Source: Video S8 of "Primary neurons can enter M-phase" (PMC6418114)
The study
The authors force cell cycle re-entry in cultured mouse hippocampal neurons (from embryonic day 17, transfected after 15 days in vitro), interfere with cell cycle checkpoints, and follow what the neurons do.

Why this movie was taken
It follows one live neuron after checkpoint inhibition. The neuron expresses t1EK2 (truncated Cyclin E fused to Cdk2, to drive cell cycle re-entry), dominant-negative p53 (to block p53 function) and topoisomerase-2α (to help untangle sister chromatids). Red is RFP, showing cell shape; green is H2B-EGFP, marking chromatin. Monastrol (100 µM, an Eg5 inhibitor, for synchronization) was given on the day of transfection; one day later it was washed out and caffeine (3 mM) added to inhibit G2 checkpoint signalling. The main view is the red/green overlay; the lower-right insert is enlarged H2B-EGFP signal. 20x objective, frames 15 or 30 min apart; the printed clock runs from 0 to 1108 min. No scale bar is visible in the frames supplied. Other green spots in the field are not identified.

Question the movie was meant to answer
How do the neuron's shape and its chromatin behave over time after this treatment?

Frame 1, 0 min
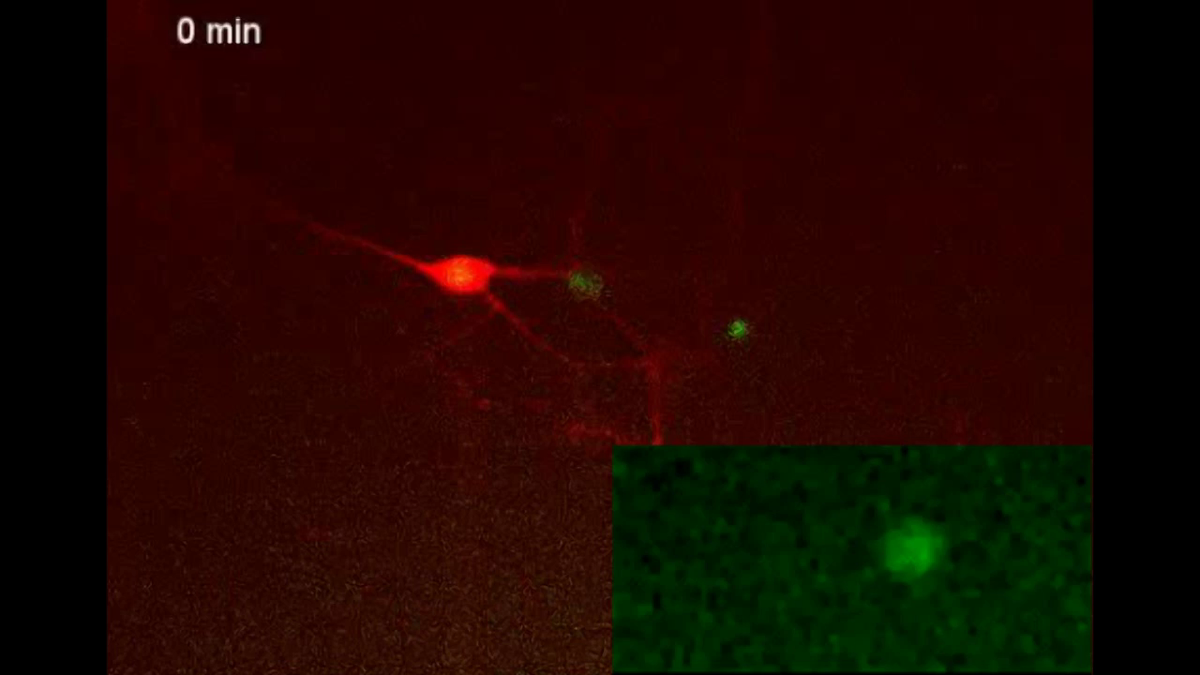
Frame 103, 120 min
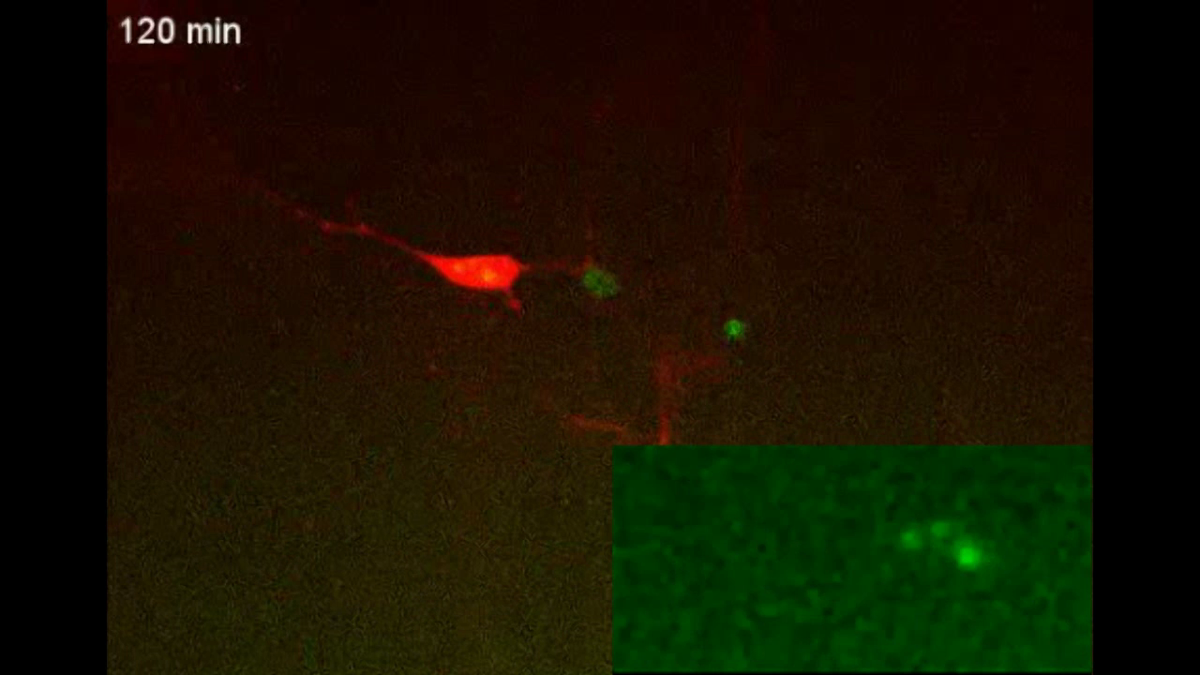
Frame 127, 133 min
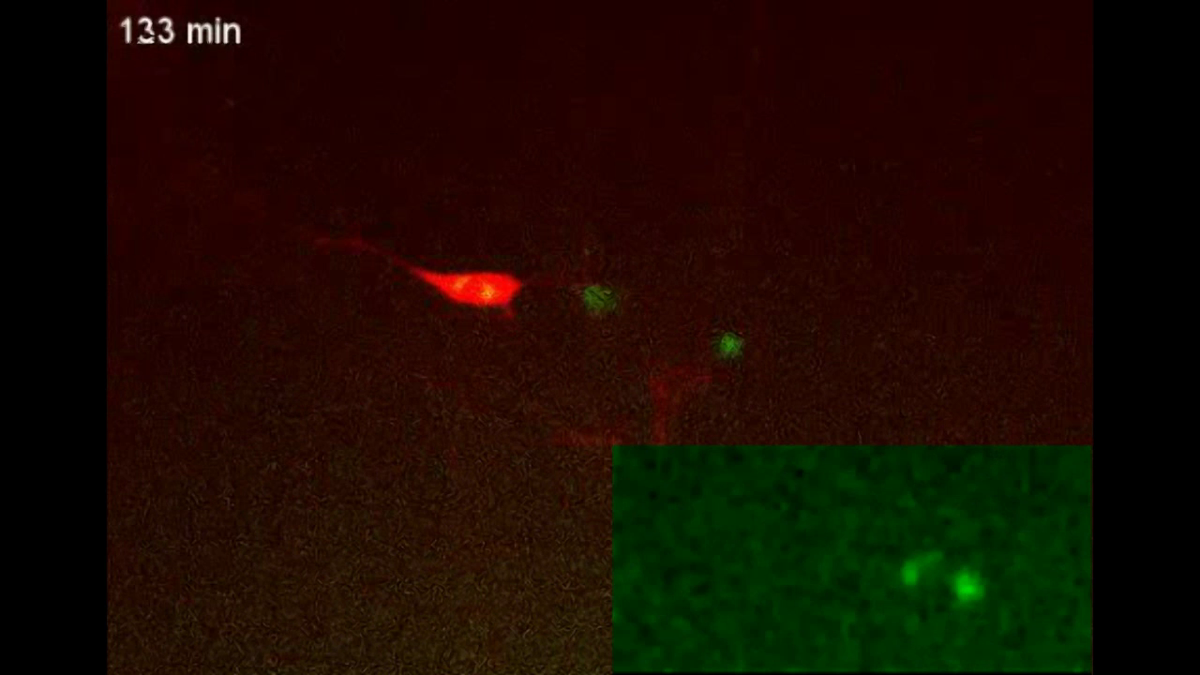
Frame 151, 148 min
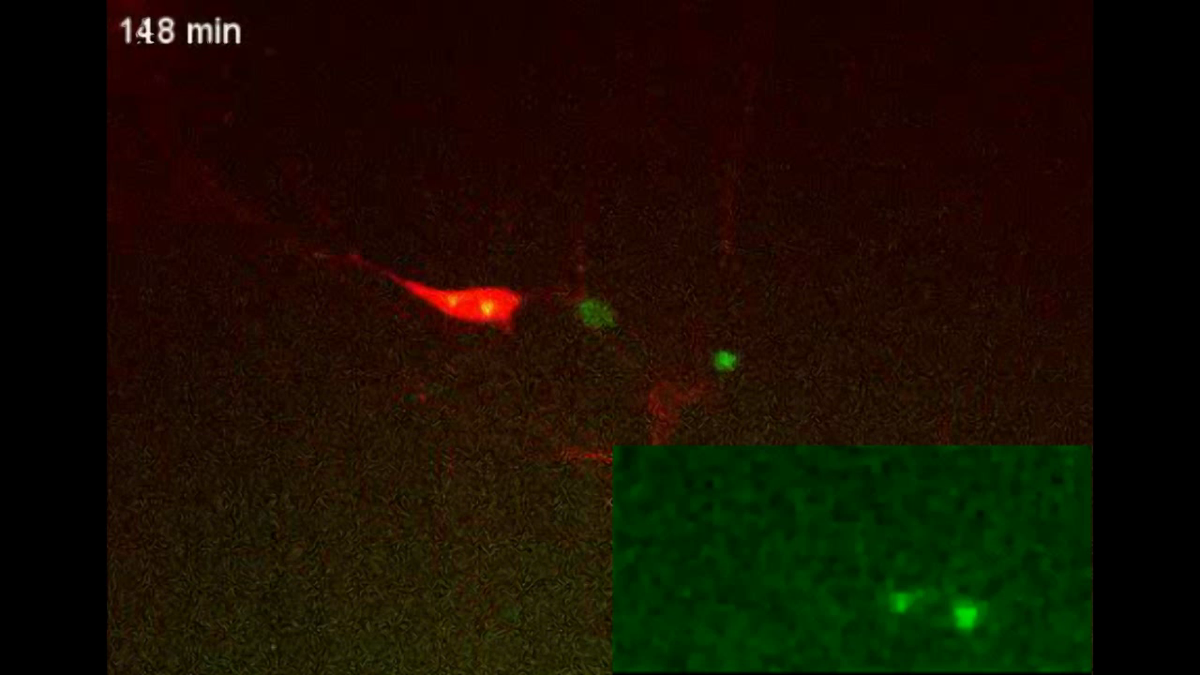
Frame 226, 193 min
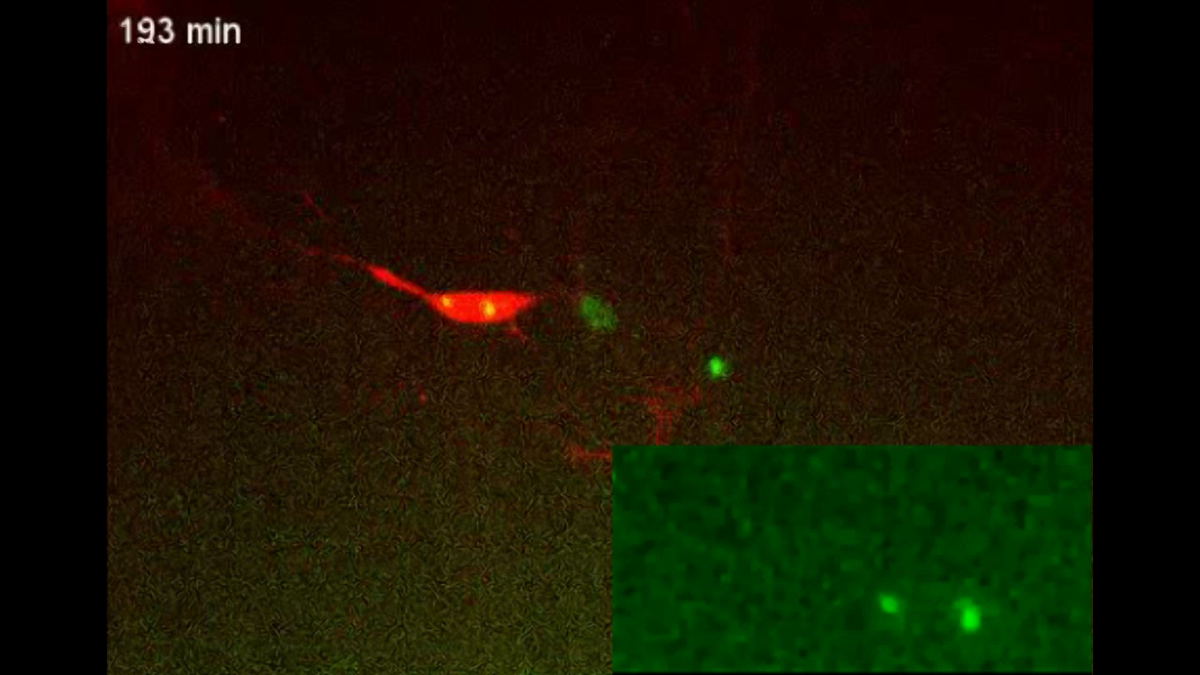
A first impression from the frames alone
Condensed chromatin forms a bar along the future division axis, then three clumps, and sorts into two sets with no plate seen across that axis. Frames: at 90 min the round nucleus has become an irregular bar lying roughly along the soma/neurite axis. It is three unequal clumps by 120 min, a bilobed plus a single mass at 133 min, and two sets at 148 min, all along nearly the same axis. Established: in ordinary mitosis the metaphase plate lies across the segregation axis. Inference: chromosomes may have been strung along a narrow or multipolar spindle confined by the uncontracted soma, with the middle clump later captured by one pole. The notes discuss the clumps but not the bar's orientation. A true plate could have fallen between exposures, or the spindle could have rotated.

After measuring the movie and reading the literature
Dividing neuron's chromosomes string out, then split
In a neuron forced to divide, the condensed chromosomes formed a bar along the cell's long axis and then split unequally along that same axis, with no crosswise line-up seen in the widely spaced images; a second dividing neuron shows a similar on-axis row.

What could not be tested comes first: no spindle, kinetochore or depth information was filmed, and images are 30 minutes apart at the steps that matter. That no plate formed cannot be shown, only that none was seen.

In ordinary mitosis the chromosomes gather into a plate across the direction in which they will part (established knowledge). Here the nucleus is round to 60 min. At 90 min the chromatin is a bar, 73 by 35 inset pixels against a nucleus of about 53, at -11 to -15 degrees. The two sets later lie along -9 to -13 degrees and the soma along -3 to -10. Three clumps at 120 min become two masses at 133; total length changes by only 7-15%. The middle clump joins the left set, which holds roughly 25-40% of the signal depending on time and method: unequal, but not a precise share. The soma elongates instead of rounding. The bar and the clumps are one exposure each.

S9, the other filmed completed division, strengthens this. At 840-930 min its chromatin is a row of clumps along the soma, 69 to 93 pixels long; at 960 min the soma is cleft and two main sets sit beside the cleft. So 2 of 2 filmed completed divisions show on-axis chromatin before two separate sets. S9 had RO3306, so monastrol washout is not required.

Several measurements go the other way. The S9 row lengthens steadily and has two peaks at 870 min, as a slow disordered anaphase would; an earlier tilted plate at 750-780 min is not excluded. The apparent shortening at 960 min holds for the main masses but not once an outlying fragment is counted (87 pixels at 990 min). S7's chromatin separates along its own axis with a bridge but is not aligned with its soma. S6 is oblique. S5 forms clumps and dies. A fixed neuron in Fig. S1o looks plate-like, so alignment may be possible in these cells.

The reader's description is right apart from the start frame. 'Strung along the axis in an unrounded soma' fits; narrow or multipolar spindle and pole capture are untested.

The paper reports aneuploidy, bridges and, after forced anaphase, a furrow pressing on chromatin, but not the bar or row, and Fig. 5a skips 90 min. The nearest known result I opened is that cells unable to round collect chromosomes badly. What remains new is this arrangement in two dividing neurons. I judge it a real, under-described case of faulty mitosis of a known kind; the plate-free reading is possible, about 0.3.

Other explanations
1. Disordered or bridged anaphase with lagging chromatin seen side-on, after a plate that was missed (about 25%). For: S7 elongates from 98 to 172 px on one axis with a lasting bridge, and its legend says anaphase; S9 lengthens steadily; the paper reports bridges. Against: discrete clumps, small length change 90-133 min in S8, S9 main sets end beside the cleft, not at the poles.
2. Ordinary plate and anaphase fitted into one gap (about 15%). For: S8 has 30 min between bar and clumps. Against: three clumps, unequal split.
3. Tilted or rotating plate (about 10%). The bar is about 1.4 times the nuclear diameter and soma-aligned; not excluded in one 2D view.
4. Fragmented or under-replicated chromatin from Cyclin E/Cdk2 stress plus caffeine: may coexist as the cause. For: >5 gamma-H2AX foci in 78% of t1EK2/p53DN neurons; S5 breaks into static clumps and dies. Untested in this cell.
5. Narrow or multipolar spindle, middle clump captured by a pole (first reader): the clump does join the left set; the spindle part is untested.
6. Display, saturation or compression artefact: rejected for S8.

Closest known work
Nearest opened: PMC7423972 (review of mitotic rounding, passages): cells prevented from rounding fail to capture all chromosomes, arrest, split poles and divide into more than two. Same: unrounded cell, badly collected chromosomes. Differs: imposed confinement of cycling cells. What is left as new: on-axis chromatin followed by two-way division in 2 differentiated neurons.
PMC6418114 (source, opened): same cells; aneuploidy, bridges, furrow pressing on chromatin; not the on-axis row.
Abstract openings only, NOT opened: PMC7542455 (Cyclin E1 overexpression, replication stress, mitotic aberrancies); PMC5650293 (Wee1 inhibition, centromere fragmentation); PMC3510051 (fly photoreceptor neurons re-entering mitosis, no cytokinesis); PMC4536468 (checkpoint time and plate centring).
Seven searches returned no report of this in neurons; they match titles and abstracts of open papers only.

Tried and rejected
Repeated frames: key S8 evidence is two exposures. Saturation: none in S8; S9 has up to about 150 saturated inset pixels when compact, so its masses were not used. Thresholds: axis stable; extents and shares partly threshold dependent, and the earlier claim of a fixed 30:70 share was withdrawn (25-40% across methods). Automatic valley output of a check picked wrong valleys at 90, 120 and 163 min and was not used there. Monastrol as a requirement: S9 lacks it. S6 as a repeat: rejected, mass at about 50-76 deg against a later axis near 90 and a very unequal split. S7 as a clean repeat: already condensed at start, with the soma at 54-66 deg against chromatin at 20-35, so NOT soma-aligned; segregation along its own axis only. S5: clumps and dies, so clumping alone is not segregation.

